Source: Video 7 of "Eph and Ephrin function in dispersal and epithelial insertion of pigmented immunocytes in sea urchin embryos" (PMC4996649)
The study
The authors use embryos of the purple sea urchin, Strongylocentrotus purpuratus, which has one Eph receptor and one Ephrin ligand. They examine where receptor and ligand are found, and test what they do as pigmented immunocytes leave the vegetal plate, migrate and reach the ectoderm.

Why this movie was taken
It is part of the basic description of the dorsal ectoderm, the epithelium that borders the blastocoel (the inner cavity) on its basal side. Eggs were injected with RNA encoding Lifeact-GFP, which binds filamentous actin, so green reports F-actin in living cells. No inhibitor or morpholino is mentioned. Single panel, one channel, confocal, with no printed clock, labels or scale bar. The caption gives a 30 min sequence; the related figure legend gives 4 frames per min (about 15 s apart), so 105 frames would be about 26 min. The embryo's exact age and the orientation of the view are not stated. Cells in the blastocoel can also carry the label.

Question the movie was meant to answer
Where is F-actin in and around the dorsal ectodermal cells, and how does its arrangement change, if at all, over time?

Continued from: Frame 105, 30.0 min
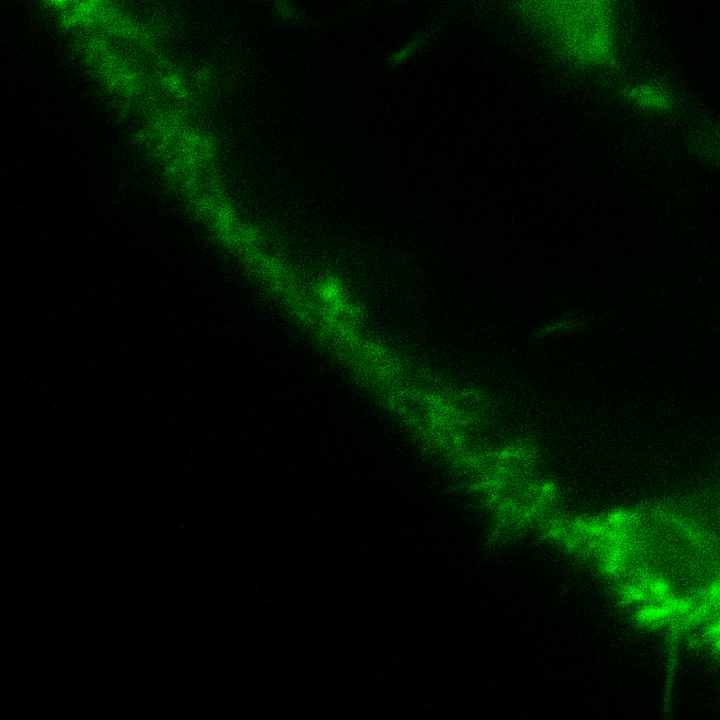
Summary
The dorsal ectoderm kept a continuous, streaky F-actin band along its outer, presumably apical, side throughout, probably microvilli over an actin cortex. Its filaments may still turn over. By 26.5 min the band's peak signal had fallen by about 35–55% over ordinary ectoderm but hardly at all along the strongly labelled cell, so bleaching alone may not explain the dimming. Facing the blastocoel, F-actin was far less stable: spikes, rods, rings and arches formed and vanished within tens of seconds to minutes. A kinked process straightened at about 4.3 min and was mostly gone by 4.9 min. A longer one ran between the strongly labelled cell and its neighbours from about 7 min, alternately kinked and straight, until it faded near 17.9 min, suggesting adhesion under varying tension. One basal site carried a thin process twice, at about 19.6–23.9 and 25.7–30 min; both times it curled or collapsed back to its root. The strongly labelled cell lies in the epithelial line with its own bright apical streaks and later domes over a dark round interior, so it is probably ectodermal. Deeper, probable mesenchymal cells appeared rounded, spindle-shaped or split into spots, partly because they crossed the focal plane. No immunocyte could be identified, and no insertion was seen.

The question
Largely answered for arrangement, less so for ownership. F-actin is concentrated apically, with weaker lateral signal (clearest in the wedge-shaped cell at 0.0 min) and patchy, changing signal basally rather than a continuous basal band. Basal change is clear at 4.9 min (ring and straight rod), 12.7 min (process with oblique spike) and 30.0 min (compact knob). The arrangement is therefore stable in its overall polarity but dynamic basally. The study's companion membrane-GFP movie, whose caption describes thin processes extending and retracting from the basal surface of dorsal ectodermal cells, makes ectodermal filopodia (cytonemes) the best reading of the processes rooted in the epithelium, and this movie shows that such processes contain F-actin. With one channel, one optical section and tissue drift of about an eighth of the field after 7 min, the movie cannot assign every process, measure actin turnover, or link these dynamics to Eph–Ephrin signalling.

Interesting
1. The ectoderm may repeatedly extend filopodia from one basal site, perhaps to sense or hold neighbours, blastocoel cells or matrix. In fly notum, all epithelial cells extend basal signalling filopodia that reach cells two to three diameters away (PMC10511103); whether these do the same is a guess. Confidence is moderate for repetition and for ownership, low for function. Mosaic labelling of ectoderm with a membrane marker, imaged in fast z-stacks, would test this.

2. The strongly labelled cell shows F-actin foci, including a patch at its corner with the neighbouring ectoderm at 28.8–29.4 min. They could be contractile or adhesive. Confidence is moderate that they change within minutes, low for function. The cell is probably ectodermal; an immunocyte already inserted in the ectoderm is the main alternative. A lineage marker plus myosin or adhesion reporters, then acute inhibition of Arp2/3 or myosin, would help.

3. Long, nearly straight apical processes stood near this cell at about 6.1–8.1, 9.2–12.4, 16.4–22.5 and 28.8–30 min, the last two at about the same place. They may be non-beating cilia, long actin protrusions or, less likely, an inserted immunocyte's outward process. Confidence in identity is low. Live tubulin and membrane markers, or acetylated-tubulin and phalloidin staining, would distinguish them.

